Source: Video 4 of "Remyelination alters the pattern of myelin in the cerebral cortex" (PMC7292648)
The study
The authors use repeated in vivo two-photon imaging through a cranial window over the somatosensory cortex of adult mice to follow oligodendrocytes and myelin sheaths before, during and after feeding with cuprizone, a copper chelator toxic to oligodendrocytes.

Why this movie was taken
It maps oligodendrocytes in 3-D in one cortical volume (425 x 425 x 300 µm) of one Mobp-EGFP mouse, fed cuprizone for 3 weeks and then followed through 5 weeks of recovery on normal diet. EGFP, driven by the Mobp promoter, marks oligodendrocytes, including cell bodies, processes and myelin sheaths; it is shown in grey. There is one panel. The volume is rotated around the depth axis at each imaging time point, so apparent motion within a time point is rotation of the view, not cell movement. The label at top left gives the time point; the drawn axes mark the pia (brain surface) and depth, 0 to 300 µm. The final part overlays two time points in false colour: baseline magenta, 5 weeks recovery green.

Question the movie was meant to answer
Where are oligodendrocyte cell bodies in this volume at each time point, and how do their positions at 5 weeks recovery compare with baseline?

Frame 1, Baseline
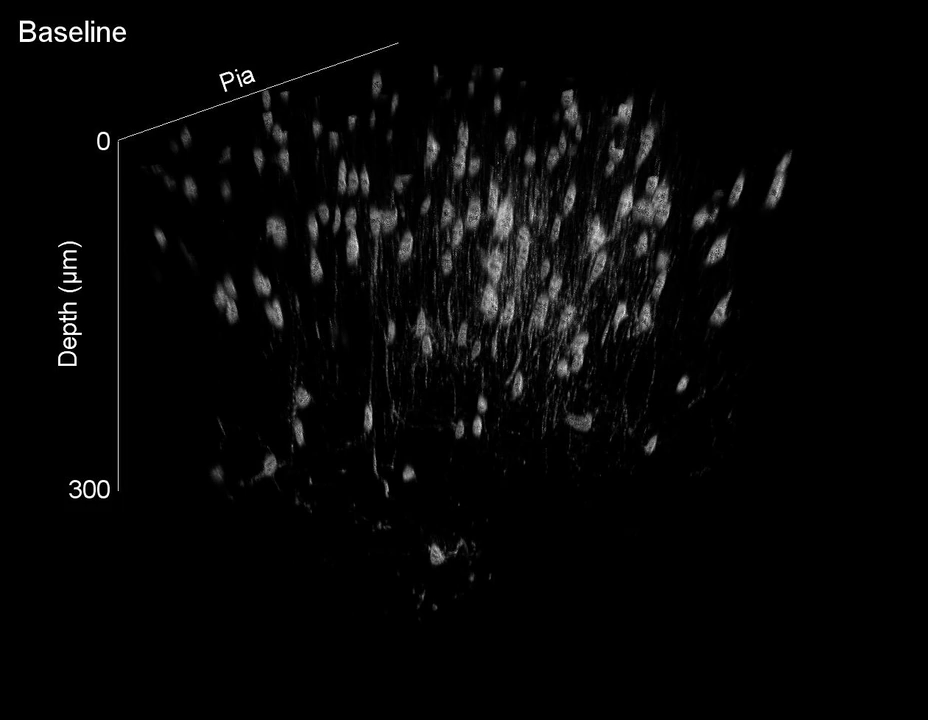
Mature oligodendrocytes populate this intact block of upper somatosensory cortex before any cuprizone. Each extends fine processes that wrap stretches of nearby axons in myelin, which speeds conduction and supports the axon metabolically. Mobp is a myelin gene switched on late in the lineage, so EGFP reports oligodendrocytes already committed to myelinating; their precursors (OPCs), as well as axons and neurons, are present but unseen.

At baseline, roughly 100 to 120 EGFP-positive cell bodies can be told apart, scattered singly or in close pairs and short rows, among thin labelled strands that are probably processes and sheaths. They are crowded toward the pia and sparse at the deep end of the block, where scattering probably also hides dim cells. Some of the vertical stretching of both somata and strands is likely axial blur, so it is weak evidence for radial orientation. Myelin here is patchy: in other work, many upper-layer axons are only partly wrapped, and adult cortex slowly adds oligodendrocytes while existing ones are very stable.

Cuprizone disturbs that stability. It is known to kill mature oligodendrocytes while sparing many OPCs, which can differentiate once the toxin is withdrawn. The experiment therefore asks which cells disappear, how many are replaced, and whether replacements occupy the old positions or new ones. This dense starting population is the reference map; one time point cannot yet show loss or turnover.

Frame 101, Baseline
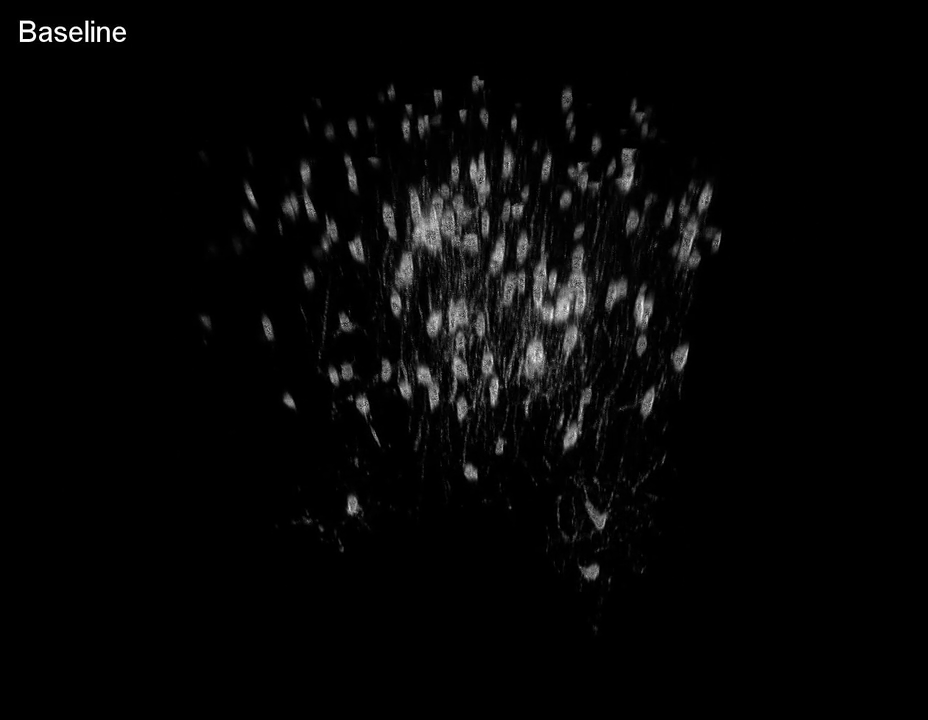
The oligodendrocyte population does not change here: this is still the single baseline time point, seen from another side. The apparent shifts of somata past one another are the turning view, not migration, birth or death. Mature oligodendrocytes, tethered to axons by their sheaths, would not be expected to migrate like this anyway.

The second viewpoint does refine the map. Several crowded clumps separate and others form as the view turns, so some of the close pairs and rows I noted earlier are probably cells at different distances lining up, rather than true neighbours or sister cells. EGFP-positive cells nevertheless occupy much of the volume from both sides, with no large oligodendrocyte-free region evident among the upper somata. Somata stay elongated along depth at every angle, which fits axial blur of roughly round cell bodies, although rotation about that axis cannot exclude some real radial elongation.

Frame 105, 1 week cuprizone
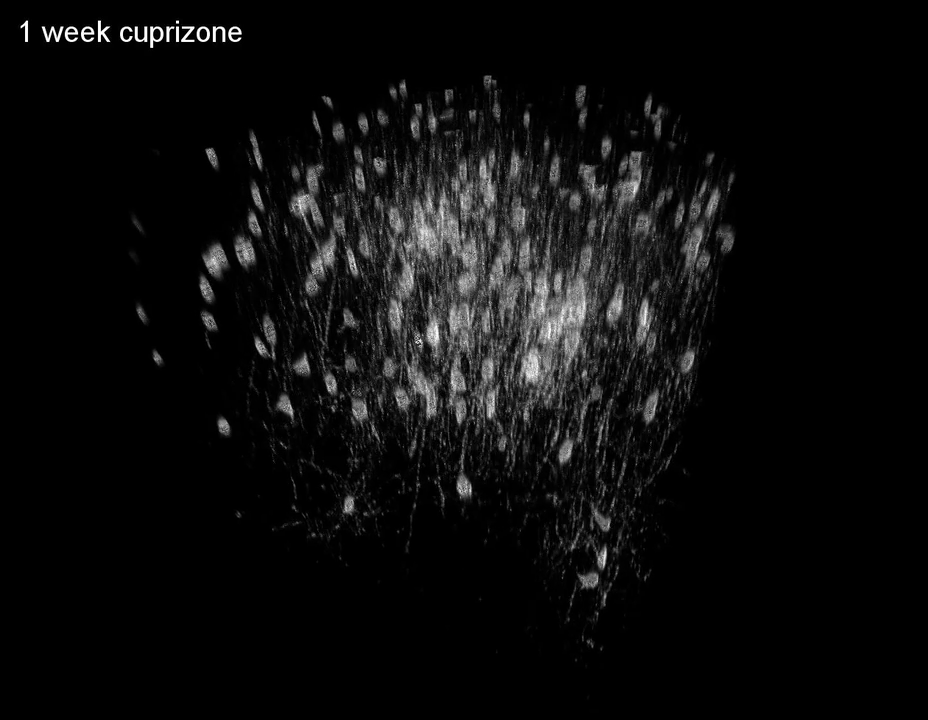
After a week of cuprizone, the oligodendrocyte population is still largely in place: EGFP-positive somata remain dense, and many cells keep their baseline positions and neighbours, including isolated ones at the sparse, deep end of the block. No wave of death is evident, although a few losses could hide in the crowded centre.

Persistence does not mean health. Cuprizone is thought to stress oligodendrocyte mitochondria, partly by disturbing copper-dependent enzymes, and in other work overt death follows over weeks. These cells may already be injured, with myelin gene expression falling, while stable EGFP and existing sheaths keep them visible.

Strands look denser and brighter, and more cells appear at one edge. Because the signal roughly doubles across the volume, better optical clarity or different imaging or display settings are likelier than rapid myelination. One deep soma, between two cells that were already there, is harder to explain that way because it has no visible baseline counterpart; it is probably a new oligodendrocyte. Brightness cannot measure myelin here; matched cell positions are the safer readout.

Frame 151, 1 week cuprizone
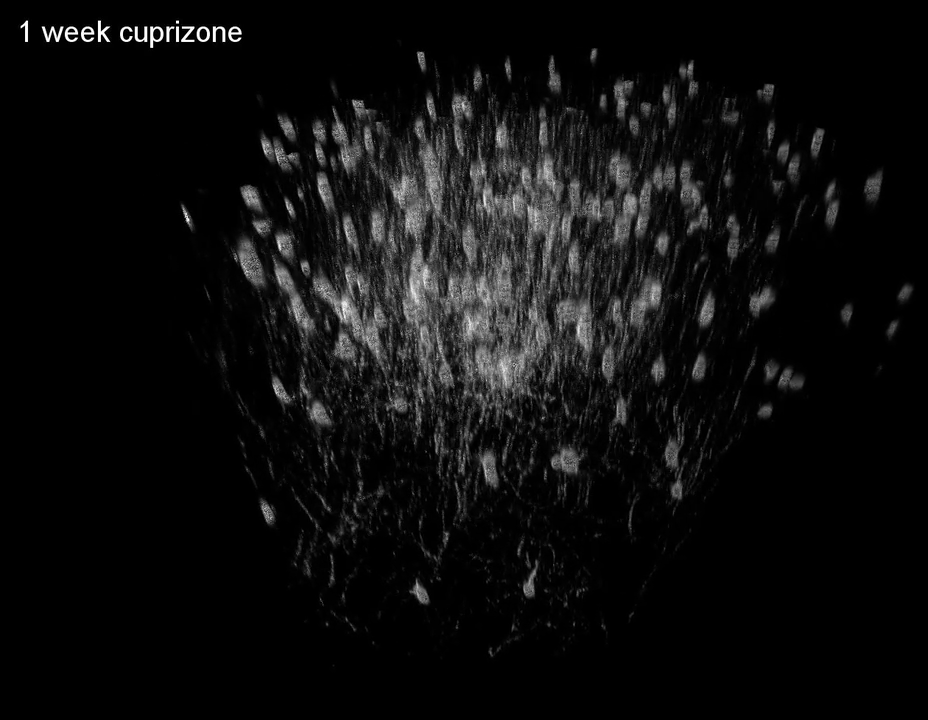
The oligodendrocyte population does not visibly change here. This is still one imaging session after a week of cuprizone, and somata that swing past one another keep a fixed spatial arrangement, so no cell is migrating, dying or being born.

The new side supports the earlier reading that there is no mass death: EGFP-positive somata fill the crowded part of the block from this angle too, with no large cleared patch. At the sparse end, individual cells can be followed as the view turns. Some remain compact and still carry thin processes, without obvious fragmentation, though subtle sheath damage would escape this view.

Strands there run obliquely and cross one another, so they are more convincing as real processes or sheaths than the parallel vertical streaks in the crowded region, which axial blur may exaggerate. In other work, cuprizone-injured oligodendrocytes can persist before dying, so these cells may be stressed already, but EGFP position and shape cannot show that.

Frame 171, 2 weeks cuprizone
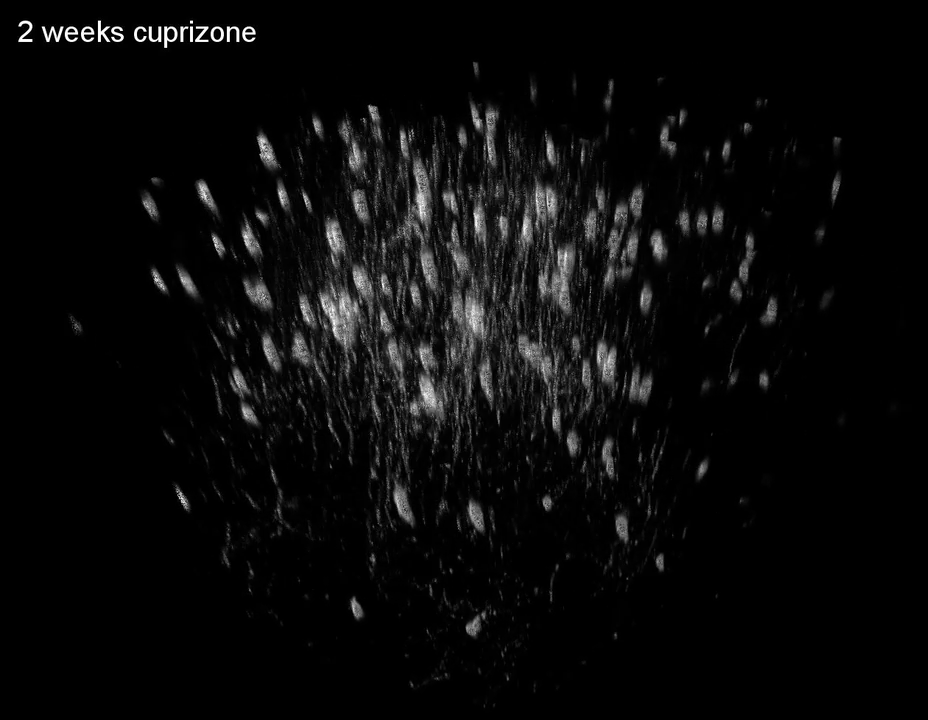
The oligodendrocyte population is now probably beginning to lose members, although most mature cells remain after two weeks of cuprizone. At matching angles, many somata keep their one-week positions, including the isolated cells at the sparse end. Several cells along one outer edge are missing or much fainter, and the crowded core resolves into more separate somata. The edge losses could be real deaths, but dimming or a slightly shifted imaging field could also remove cells there.

The network between somata has thinned more clearly than the somata themselves, including fine strands around surviving cells at the sparse end. Injured oligodendrocytes may be losing processes or sheaths before their cell bodies, as expected if mitochondrial stress starves the costly upkeep of membrane. Thin strands also fade first when imaging is dimmer, so this is not proof of demyelination.

Later shifts among somata are only the turning view. Replacement by OPCs cannot be judged from this session.

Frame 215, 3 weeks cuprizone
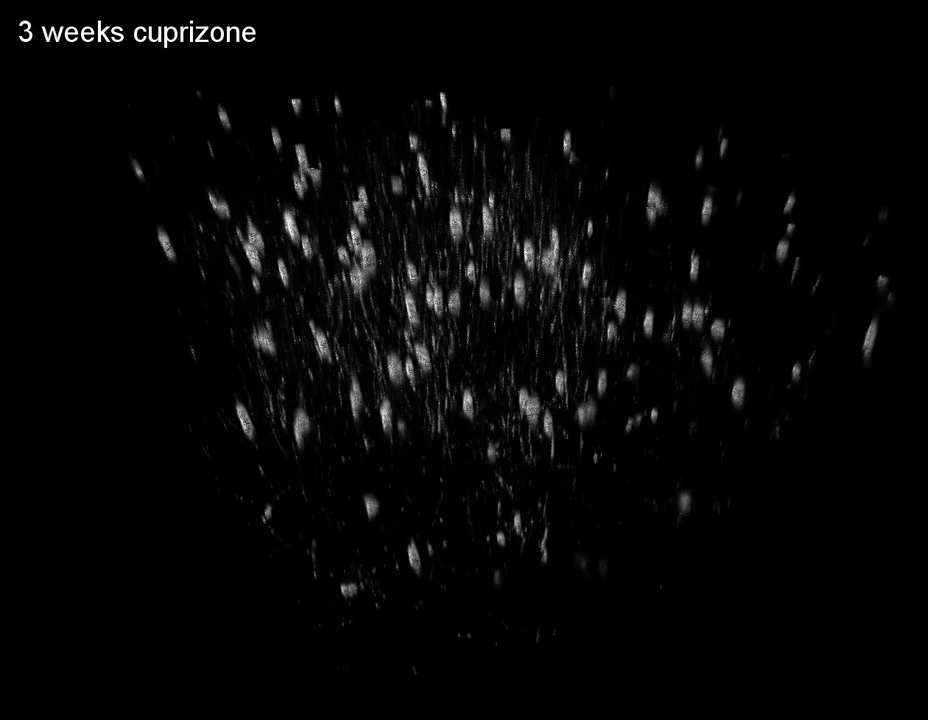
Oligodendrocyte loss is now much more convincing, although a large share of the population survives three weeks of cuprizone. At nearly matching angles across the two sessions, the crowded core drops from overlapping clumps of EGFP-positive somata to mostly separate cells with dark gaps. Survivors keep their positions, including small groups along the outer edge. At the sparse end, one isolated soma has disappeared while neighbours remain. This selective loss fits individual cell deaths better than uniform dimming, though the signal is also weaker overall, so faint cells may be undercounted.

The strand network has thinned again, most clearly around the sparse-end survivors. Some sheaths probably vanished with their parent cells, while others may have been withdrawn by injured ones; lower signal could exaggerate both.

The abrupt drop between weekly sessions fits delayed death after accumulated metabolic injury, and in other work such loss continues after cuprizone stops. Replacement by OPCs is not evident here.

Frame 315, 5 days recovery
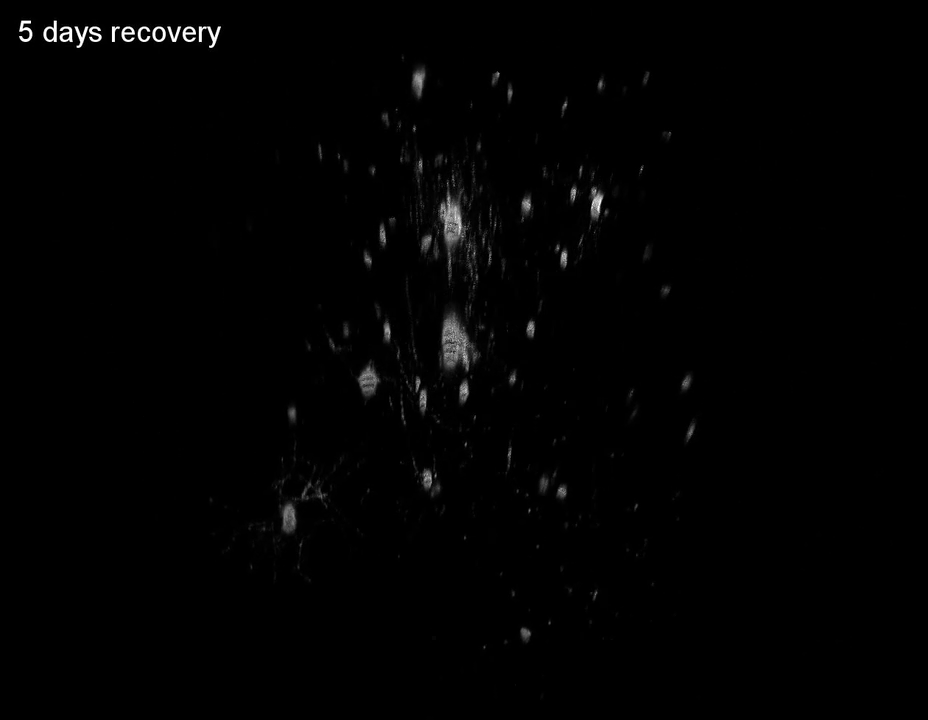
The oligodendrocyte population keeps collapsing after cuprizone is withdrawn, while the first replacements seem to appear. EGFP-positive somata thin sharply by 3 days of recovery and again by 5 days, and the remaining ones look smaller and dimmer. This supports delayed death: injury sustained during feeding probably commits cells to die after the toxin is gone. Most of the strand network goes too, as expected if sheaths are lost with their parent cells.

Against this loss, a few conspicuously large, bright cells with no clear counterpart at 3 weeks are present by day 3. One near the sparse end and another in the core send out radiating processes; a third has a broad soma, and a possible fourth stands out by day 5. They are probably OPCs that have differentiated and switched on Mobp, exploring axons to wrap. Their brightness argues against general optical dimming, although display scaling could make older cells look fainter. Loss still far exceeds replacement.

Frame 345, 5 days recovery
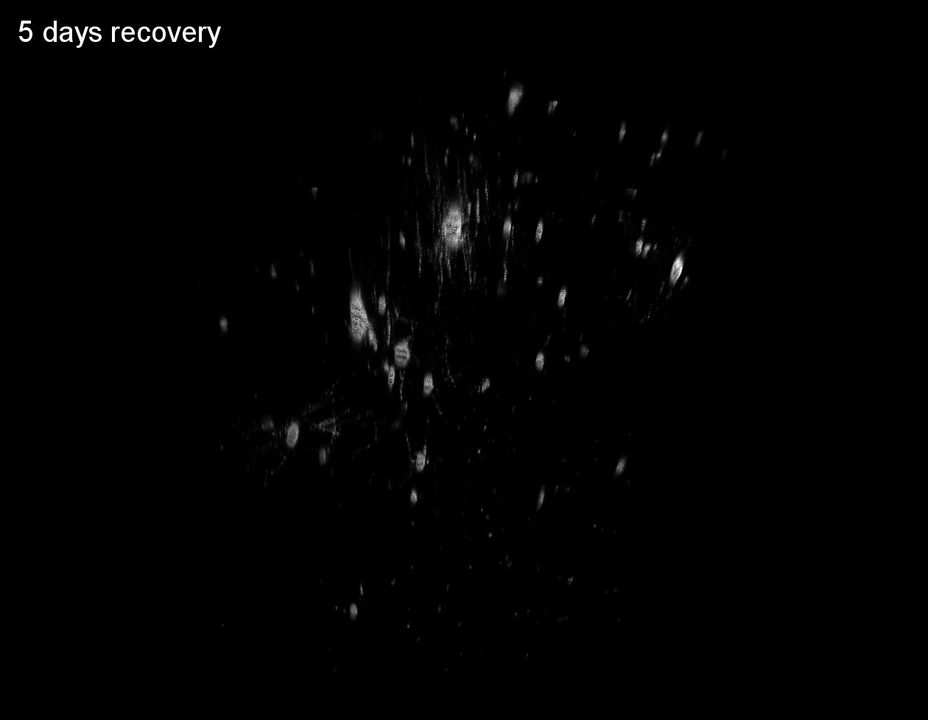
The oligodendrocyte population does not visibly change here: this is still the fifth day of recovery, and the somata only swing past one another as the view turns. The new side confirms that the depletion is real, since wide gaps separate the remaining EGFP-positive cells from this angle too, and few small somata carry visible processes. Faint puncta scattered among them may be remnants of sheaths or processes, though noise could look similar.

The likely replacements now differ in how convincing they are. The core cell keeps fine strands around it as the view turns, so its arbor probably surrounds the soma, as expected of a young oligodendrocyte sampling many axons. The sparse-end cell also keeps its branches, and the bright cell at the outer edge trails thin strands, strengthening its case. The broad cell separates from its neighbours without a clear arbor, so I was too confident in calling it a new oligodendrocyte; it could be a close pair or another bright structure.

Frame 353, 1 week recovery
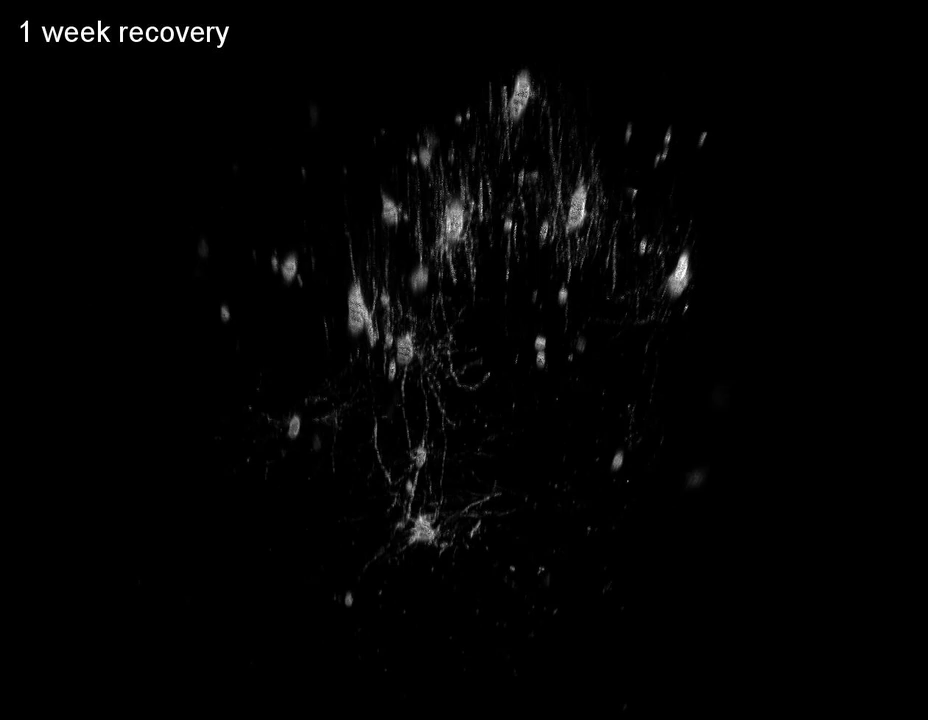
Replacement has now accelerated sharply: within about two days, several large EGFP-positive cells have appeared where none was visible at day 5. Most lie in the core, while one in the sparse region sends branches in several directions from an irregular soma. They are probably OPCs that survived cuprizone and have now differentiated far enough to express Mobp. Small survivors change little in brightness, so a general gain in signal is unlikely to explain the new cells.

The strand network is also regrowing, with dense strands around the new core cells and long, curved ones near the sparse-region cell. These probably include exploratory processes and early sheaths, but wrapping cannot be confirmed here. The bright cell at the far edge, already present at day 5, now looks larger and has more strands beside it. It may be maturing, but a new cell lining up with it would look the same.

Loss has not ended: a few small somata vanish, probably through delayed death, as others hold their positions. New cells appear in former gaps, but whether these match baseline positions remains open.

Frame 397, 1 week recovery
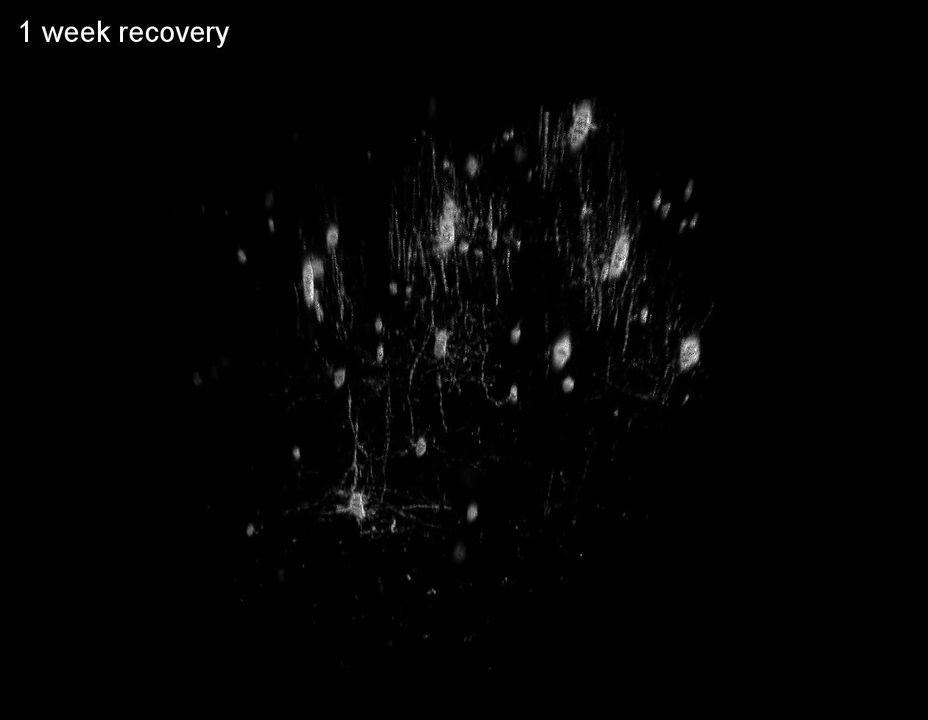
The oligodendrocyte population does not visibly change here: this is still the one-week recovery session, and somata only shift past one another as the view turns. The new side settles what happened at the far edge: the enlarged, strand-rich body separates into two bright somata. Only one soma stood there at day 5, so its apparent growth was probably a second, new oligodendrocyte in line with it.

Those two cells differ. One keeps fine strands beside it, while the other has a smooth soma with little visible arbor, so its identity as a new oligodendrocyte rests mainly on its sudden appearance. The branched cell in the sparse region holds its long processes from this angle too, and a mid-depth core cell sits beside a tangle of curved, beaded strands. These arbors fit young oligodendrocytes contacting several axons, some perhaps already forming sheaths. Large gaps persist between cells, so replacement remains local and far from complete.

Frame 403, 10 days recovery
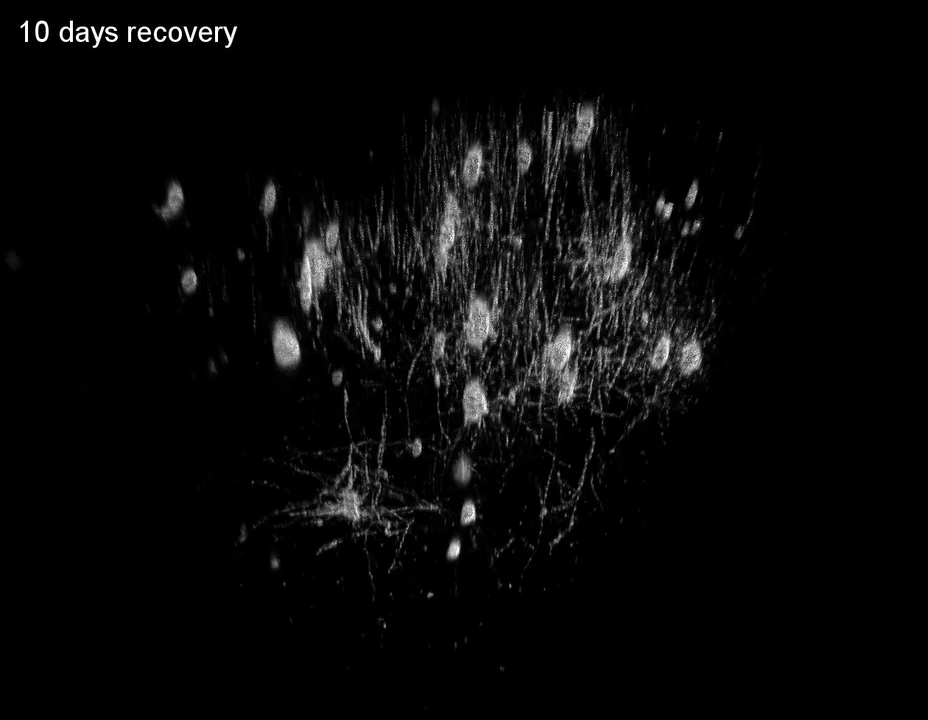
Replacement is now outpacing loss: within about three days, at least half a dozen large EGFP-positive somata have appeared, in the core, along the outer edges and in former gaps. OPCs probably differentiated in a concentrated burst, since several small somata keep their positions without brightening, which argues against a general gain in signal.

Other small, faint somata grew larger and brighter in place, including one near the top of the core and one at its far side. These are probably young oligodendrocytes still accumulating EGFP, so I was too quick to treat all small cells as survivors.

The young cells are also building arbors. The branched sparse-region cell has extended more and longer processes, and long oblique strands now cross formerly empty tissue nearby. Dense strands fill the core, probably including new sheaths, though axial blur exaggerates parallel ones and wrapping is unproven. A few small somata vanished, so delayed death may continue, though new strands could hide some in the core.

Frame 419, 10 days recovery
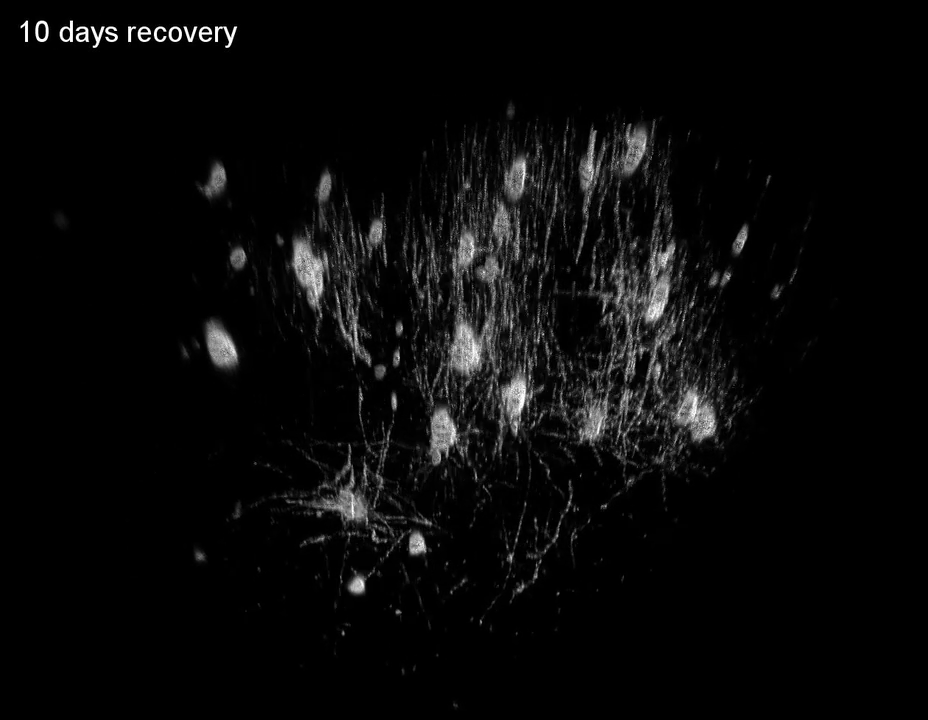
The oligodendrocyte population does not visibly change here: this is still the tenth day of recovery, and somata pass one another only because the view turns.

The new side supports a strong replacement burst. One long bright body in the upper core resolves into at least two somata, and a lower pair separates into a large, well-defined cell and a more diffuse one fringed with strands, so overlap had been hiding cells. That fringed cell, the branched sparse-region cell and a far-side core cell whose strands reach sideways into a gap all keep their arbors, as expected of young oligodendrocytes contacting many axons.

Not every bright cell shows this. The large smooth soma at the outer edge and two compact ones at the sparse end have little visible arbor; they could be survivors stripped of sheaths, or newer cells whose fine processes are too dim. A dark pocket also opens within the core's strand network, so myelin there is probably still patchy.

